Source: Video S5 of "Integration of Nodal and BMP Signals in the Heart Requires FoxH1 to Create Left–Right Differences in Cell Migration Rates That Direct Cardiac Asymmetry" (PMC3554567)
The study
The authors film heart muscle (myocardial) cells in living zebrafish embryos during the stages when the disc-shaped cardiac cone is normally converted into the linear heart tube. They track cells on the left and right of the cone, and test what Nodal and Bmp signalling do in their migration.

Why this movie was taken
It is the condition in which both pathways are reduced. The embryo was injected with two morpholinos, one against spaw (southpaw, a Nodal ligand) and one against bmp4 (a Bmp ligand). Myocardial cells express GFP from the myl7 promoter (green; the caption writes myl17). Single panel, dorsal view, confocal stack merged to one plane per time point; the first frame is labelled Anterior (top), Posterior (bottom), Left and Right. The embryo was in agarose with tricaine at 29°C. Filming began at 19–20 h post-fertilization; movies in the study average 4.5 h. Frame interval and scale are not given.

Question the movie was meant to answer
How do myocardial cells move, in direction and speed, on each side of the cone when both ligands are reduced?

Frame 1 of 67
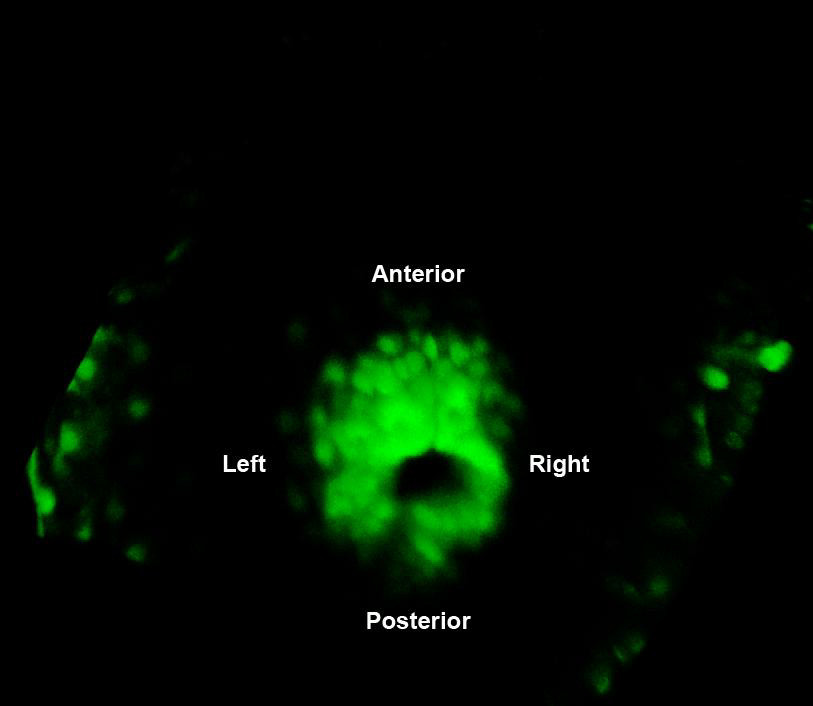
The myocardium has already assembled into the cardiac cone, the disc that two bilateral sheets of heart precursors build by meeting at the midline. The myl7 reporter marks these differentiating muscle cells as a nearly closed ring around an unlabelled lumen, where endocardial cells normally sit, though they carry no marker here. A thin dark seam running anteriorly from the lumen probably records where left and right sheets joined. The lumen lies toward the posterior, with a broader mass of myocardium ahead of it. Dimmer, separate cells surround the brighter core; in other work, central cells contribute mainly to ventricle and peripheral cells to atrium, the latter differentiating later.

Normally the cone's cells migrate together, anteriorly and leftward, with left cells faster, so the disc rotates and extends into a tube that jogs left. Spaw supplies the left-sided Nodal cue, and Bmp signalling also influences this migration. Reducing both ligands asks whether cells still move, how fast, and whether the sides still differ.

For now, the cone sits roughly at the midline with no obvious leftward extension, so cone assembly has survived the knockdown. One frame cannot show speed or direction. The scattered signal far lateral lies outside the cone; its identity is uncertain.

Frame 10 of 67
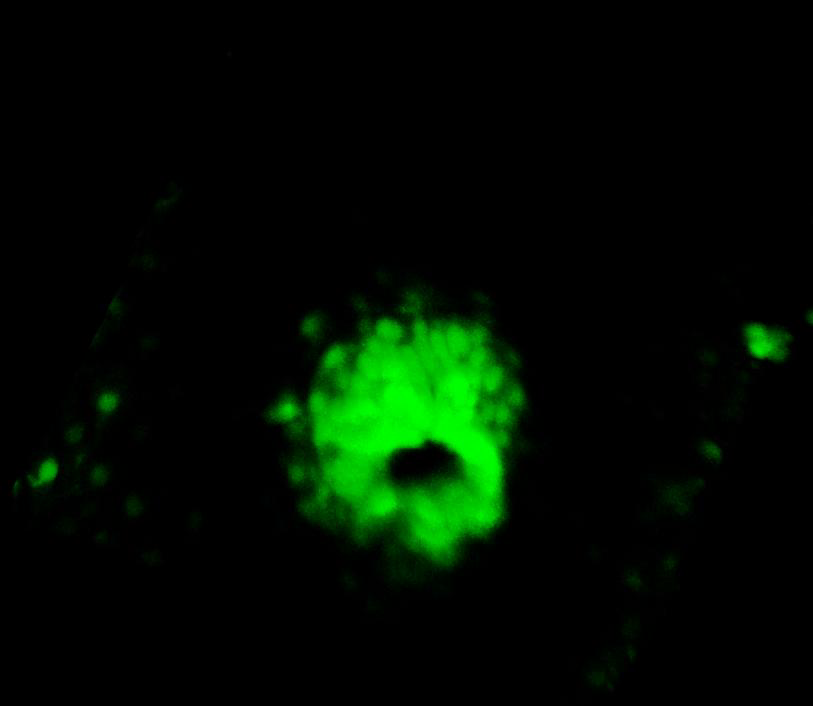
The two sides of the cone are still holding together as one sheet, shifting only slightly anteriorly with no clear leftward push. The anterior rim and lumen have both crept forward, while the posterior edge has moved less. Left-flank cells go a little farther than right-flank cells, but scattered cells beside the heart also move more on the left, so this small difference could be embryo drift or tilt. The midline seam still runs almost straight ahead of the lumen, so the disc has not visibly rotated. With Nodal and Bmp ligands both reduced, the bias that normally makes left cells outrun right ones is probably weak.

The lumen has become shorter front to back as the posterior myocardium closes in on it. This could be local cell rearrangement or a tilt of the sheet in depth, which a merged stack cannot separate.

Meanwhile the myl7 reporter has strengthened in the core and in peripheral cells, so differentiation probably continues despite the limited movement. Two separate cells on the left, faintly visible from the start, brighten most. The anterior one does so gradually, as expected for accumulating GFP. The other, beside the mid-left flank, nearly doubles its signal in the last frame of the interval as it becomes compact, too abruptly for reporter build-up alone; rounding up or a change of depth is more likely.

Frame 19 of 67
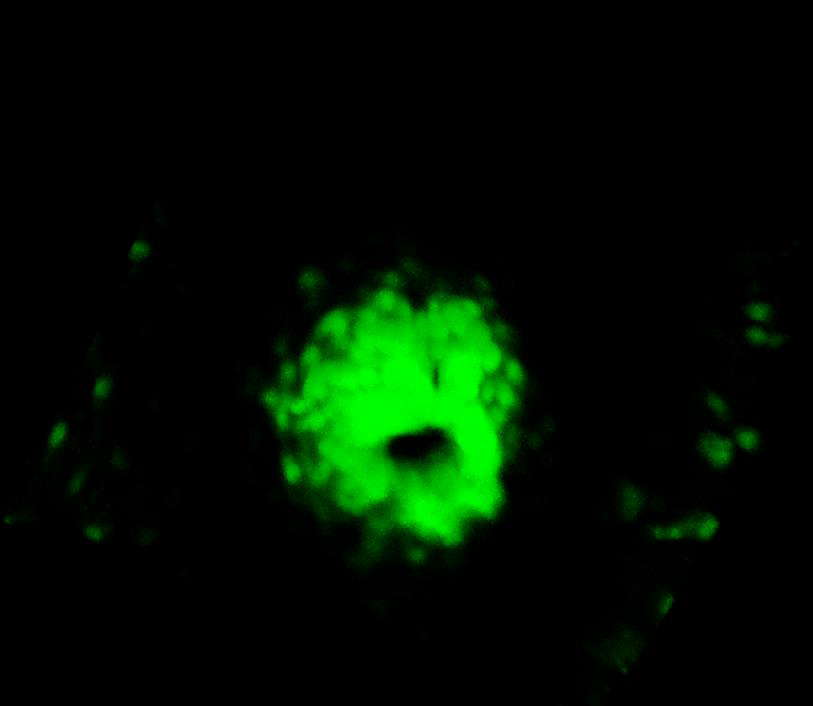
The cone is moving mainly anteriorly, and its left flank is now clearly leading. The posterior rim advances with the anterior rim and lumen, so the ring travels as a coherent sheet, but cells along the left rim go up to about twice as far as those on the right, most clearly toward its anterior and posterior parts, and drift slightly outward. The seam keeps its orientation and the disc shows no clear rotation. Some left-sided advantage therefore seems to survive at the periphery, perhaps from incomplete knockdown, without turning the core. Scattered lateral cells also move forward, some as far as the cone, so embryo drift or deformation may inflate the apparent speed.

The isolated cell beside the mid-left flank stays round and bright for a few frames, then stretches into two lobes. The inner lobe meets the rim while the outer one dims. Rounding followed by two lobes resembles a dividing cell, although one cell sending an extension toward the flank would look similar without a nuclear marker. Neighbouring peripheral cells brighten around it, consistent with later myl7 activation, and together they widen the left margin.

The lumen narrows further front to back, while a slit opens or becomes clearer along the seam. Left and right myocardium may be separating locally there, or the sheet may be changing depth. No tube has begun to extend.

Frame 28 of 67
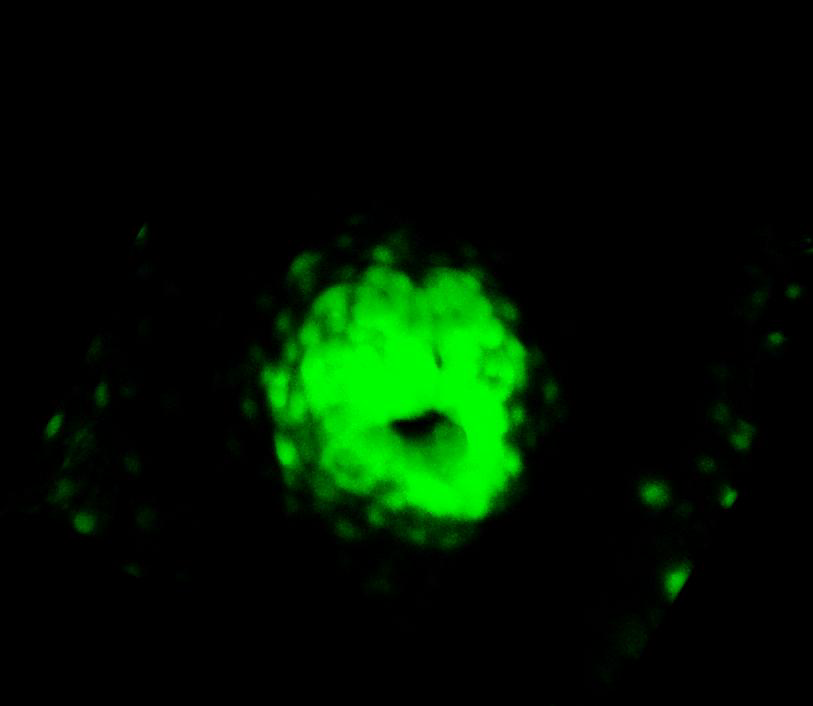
The cone keeps advancing anteriorly at a fairly steady pace, with its two sides now well matched. Recognisable cells on the left and right flanks cover similar distances, the right ones if anything slightly more, so the left lead of the previous interval is not sustained. Each flank also edges outward, so the sheet broadens a little rather than shifting left. The seam stays nearly aligned with the body axis, as expected if motility persists while the cue distinguishing the sides is weak. Several left lateral cells move less than the cone, making drift an unlikely full explanation.

The slit along the seam has not widened, which weakens the idea that left and right myocardium are separating there. The lumen's posterior part fills with dim, graded myl7 signal bounded by the sharp right wall, probably myocardium at another depth; infolding or tilt could produce this.

Faint cells become clearer around the posterior and right margins, consistent with continuing peripheral differentiation. No tube extends yet.

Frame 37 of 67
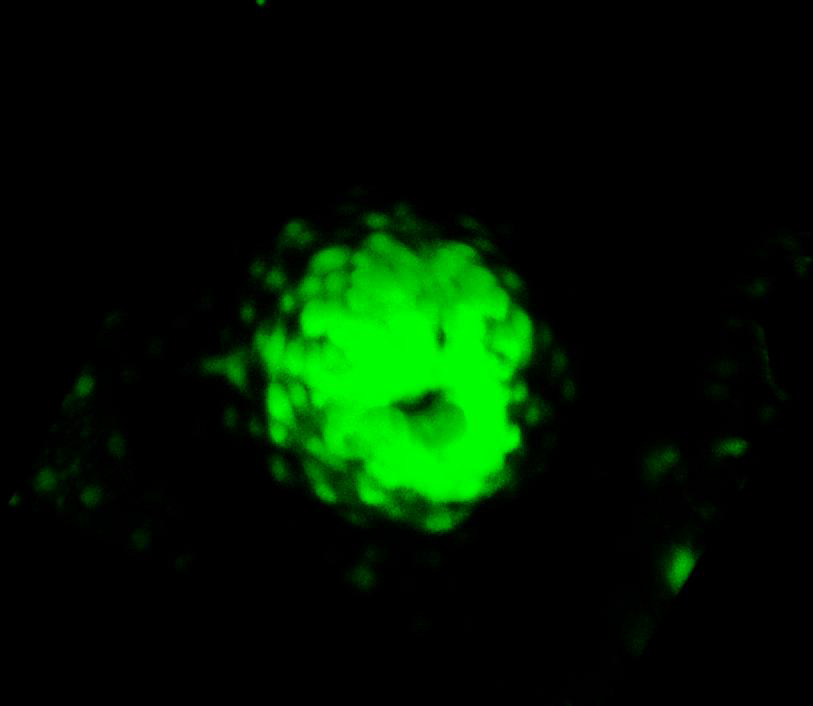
The left flank of the cone outpaces the right again as the whole sheet moves forward. Left peripheral cells advance about 1.7 times as far as those on the right and lean slightly outward, while right-rim cells gain little on the seam slit. The lead runs along the whole left rim, so it is hard to assign to one wandering cell. The slit keeps its orientation and there is no leftward turn of the core. Residual left-sided signalling after incomplete knockdown could do this, as could a change in the sheet's shape or tilt. Several scattered lateral cells advance nearly as far as the core, so part of the shared movement may be whole-embryo drift, but uniform drift cannot make one flank lead the other.

The anterior rim gains slightly on the lumen and posterior rim, a modest lengthening that is not yet a tube.

Left and posterior peripheral cells brighten into a more distinct outer rim, consistent with continued myl7 activation in later-differentiating cells. The dark part of the lumen shrinks while dim signal still fills its posterior half, so myocardium is probably closing or folding beneath it, though tilt remains possible.

A spiky cell beside the left flank appears only late in the interval, too abruptly for gradual reporter activation; it probably entered the imaged depth, and its identity is uncertain.

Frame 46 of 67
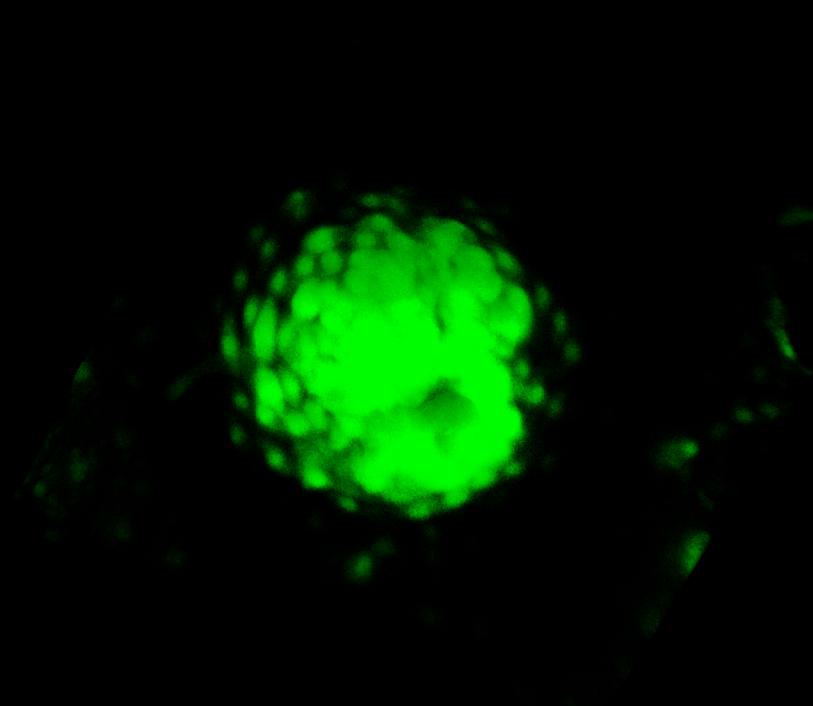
The cone is still advancing anteriorly without turning, its left and right halves closely matched. Recognisable cells on both flanks and the seam slit move forward together, with no left-side advantage, as expected when the ligands that bias migration are reduced. Scattered lateral cells and one behind the cone also move forward, but mostly less, so drift probably explains only part of the advance. The posterior rim again lags a little, yet the cone stays round, with no tube.

The last dark gap in the lumen is replaced by graded myl7 signal, so myocardium now lies above or below the whole opening. Closure, infolding or tilt could each do this. Peripheral cells on both sides are brighter or better resolved and often elongate along the rim, consistent with later differentiation and spreading around the core.

The spiky cell probably leaves the left flank quickly, rounds up, then stretches out again. This independent motility suggests a wandering cell, perhaps a macrophage, rather than cone myocardium.

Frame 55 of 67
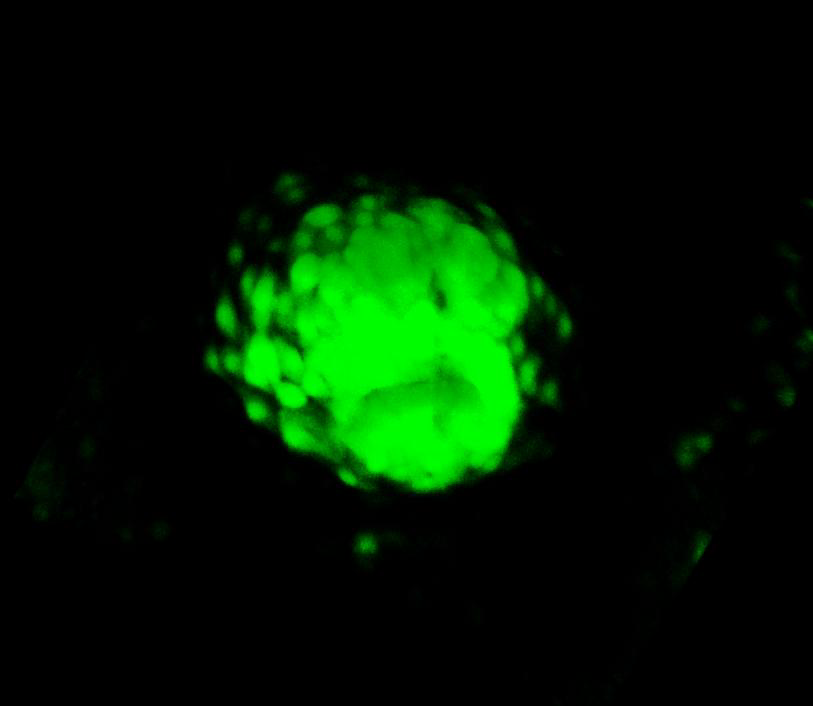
The cone is still advancing anteriorly as one sheet, but its left and right edges are again unequal. Peripheral cells at the left-posterior margin move more than twice as far forward as their counterparts on the right, and outward too; mid-left cells gain more modestly on the right flank and the seam slit. This could be residual left-sided signalling after incomplete knockdown, or a local change in the sheet's shape. The slit keeps its orientation and no tube extends, so the core is not visibly turning. The slit is a weak test, however, because in normal embryos the anterior border between the two sides moves little while the posterior border shifts clockwise [PMC9492702].

The lumen region becomes a broad transverse groove of graded myl7 signal beneath a sharper anterior lip, which favours a fold over simple closure. The posterior margin smooths as several rim cells fade or merge with the core, more likely from a change in depth than loss of differentiation, since scattered lateral cells dim too.

Gaps open among the left peripheral cells, suggesting looser packing there. The spiky cell disappears early in the interval, as expected for a wanderer leaving the imaged depth.

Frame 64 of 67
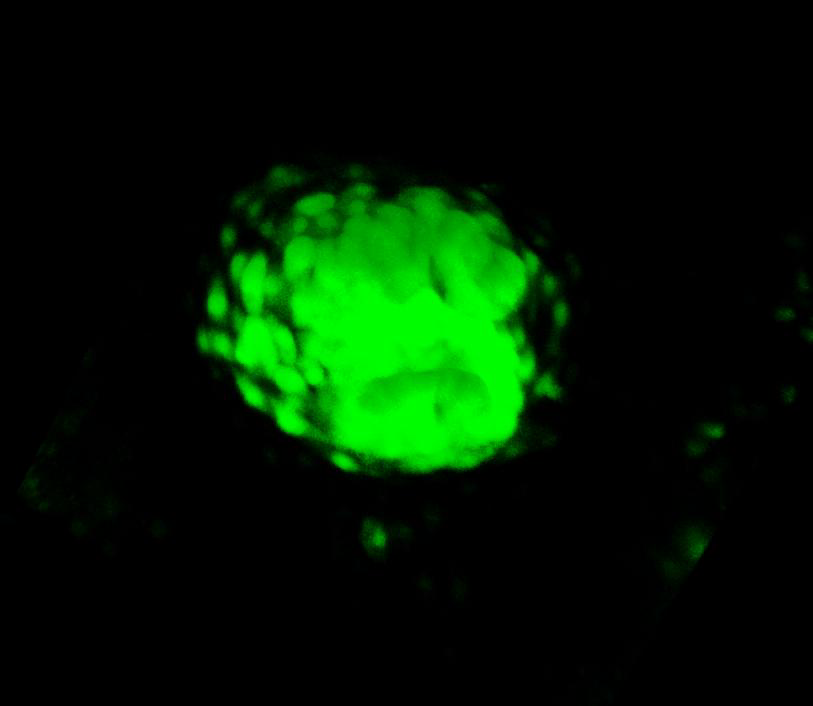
The cone keeps moving anteriorly as one sheet, with only a slight leftward component, and still does not turn into a tube. Cells on the left flank gain somewhat more ground than outer cells on the right, and lean a little outward, but the right margin of the core nearly keeps pace. Any residual left-sided advantage is therefore small in this interval and largely confined to loosely packed peripheral cells. The seam slit leans slightly left at its anterior end and does not swing rightward with the leading left flank, though the anterior seam is an insensitive gauge of rotation. Scattered cells vary: some barely advance while others nearly keep up with the cone, so drift may account for part of the movement but cannot be measured well.

The posterior rim advances farther than the anterior rim, shortening the cone slightly front to back rather than extending it. The transverse groove keeps its width but gains a more distinct posterior edge, consistent with myocardium folding or tilting there, though the merged stack cannot decide between these.

On the right, one peripheral cell turns angular, perhaps spreading protrusions or changing depth.

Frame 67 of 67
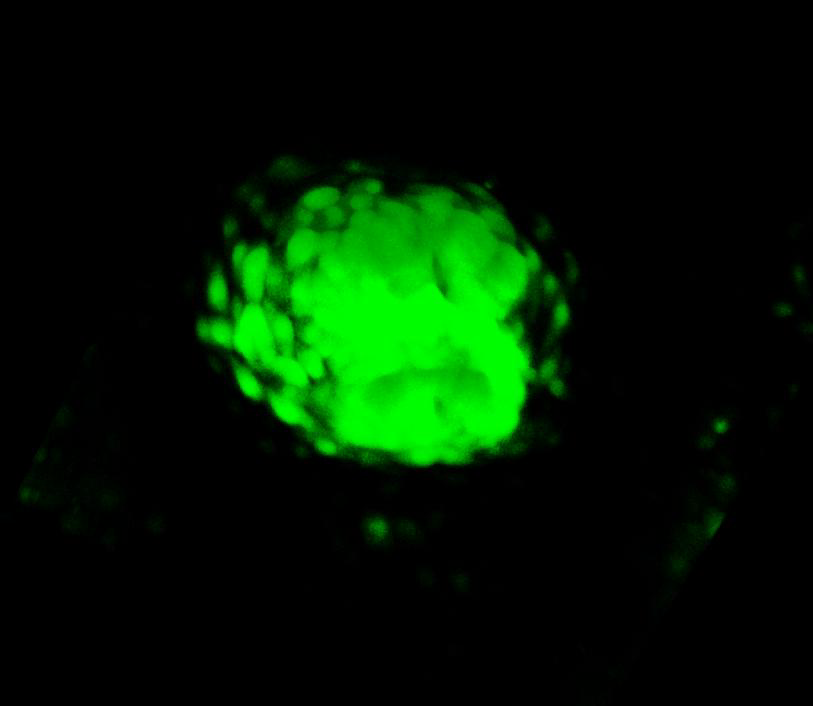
The myocardium ends the movie still as a round cone, with its left periphery again outpacing the right. Left-flank cells advance anteriorly about twice as far as outer right cells or the seam slit, though all of these shifts are small. Anterior-left cells also shift slightly toward the midline, while a cell at the posterior-left rim slides forward and outward along the margin. Together these paths suggest a weak clockwise circulation of the left rim, the direction in which a normal cone turns, perhaps from residual Nodal signalling. The slit keeps its angle, so the anterior core shows no sign of following. Cells behind the cone advance almost as far as the left flank, so drift or tissue deformation may contribute.

The posterior rim again gains on the anterior rim, compacting the disc rather than extending a tube. The angular right cell now resolves into two bodies, making overlapping neighbours or a division plausible alternatives to protrusive spreading.

Overall, reducing both ligands leaves cells motile and mostly anteriorly directed, with a modest left-rim lead that comes and goes rather than arising only at the end.

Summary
The cone is a sheet of myl7-expressing muscle cells around a lumen, which normally rotates and extends leftward into a tube through faster movement of its left cells. With Spaw and Bmp4 reduced, it had still assembled at the midline by frame 1, then moved mainly anteriorly as a coherent sheet. The seam slit advanced fairly steadily from frames 19 to 67, hardly shifting sideways but leaning gradually left at its anterior end. The last dark part of the lumen gave way to graded signal by frame 46, leaving a transverse groove by frame 55, probably a fold or tilt.

Peripheral cells brightened through most of the film, especially on the left, suggesting that differentiation continued. The left rim was widely spread by frame 55, but the core stayed round, with no clear rotation or tube through frame 67. Drift probably contributes to the advance. The frame interval is not given; if the film lasted the study's average of 4.5 h, it ended around 23.5–24.5 h post-fertilization.

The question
The movie answers this partly. Direction is fairly clear: myocardial cells on both sides move mostly anteriorly, with little shared leftward movement. Speed can only be compared between sides, since scale and interval are missing. From frames 19 to 67, cells beside the seam and on the right flank cover similar distances, while left-rim cells go about 1.25 times as far as right ones. That lead comes in bouts (frames 10–19, 28–37, 46–55 and weakly after 55) with evenly matched stretches between. In the study's wild-type film the same frames give a left flank moving more than three times as far as the right, and also leftward. In its spaw-morphant film the left does not lead. The left–right bias is thus strongly reduced here but not plainly zero in this embryo. The weak clockwise circulation of the left rim remains uncertain: the slit leans the other way, but the anterior seam hardly moves even in normal rotation [PMC9492702], and the posterior border cannot be followed here. Settling it needs drift-corrected tracks and more embryos; comparing speed with single knockdowns needs the frame interval.

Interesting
1. Graded signal fills the lumen and becomes a groove (frames 28–67). Myocardium may be folding inward, so involution might persist without rotation. I am moderately sure the depth arrangement changes, but not that it folds; tilt or closure remains possible. Unmerged stacks with membrane and endocardial markers would test this.

2. The periphery advances and spreads farther on the left than on the right, with looser packing by frame 55. This may reflect residual left signalling, uneven differentiation or oblique mounting. The spread is clear; its cause is not. In other work, Nodal's effect on tissue convergence is found in the outer cells of the disc [PMC9492702], so a residual effect could show there first. Photoconverting rim cells would separate movement from new myl7 expression, while lefty expression and repeated mounts would test signalling and tilt.

3. Two cells beside the left flank behave abruptly. One brightens suddenly at frame 10, rounds up and becomes two-lobed at frame 13 as it meets the rim, perhaps dividing. A spiky one appears at frame 36, leaves the flank, rounds up, re-extends and disappears after frame 46. The second could be a wandering macrophage, with autofluorescence or engulfed GFP explaining its signal, or a detached myocardial cell. I have low confidence in either identity. Nuclear and mpeg1 reporters, an unlabelled fluorescence channel and finer time sampling would help.

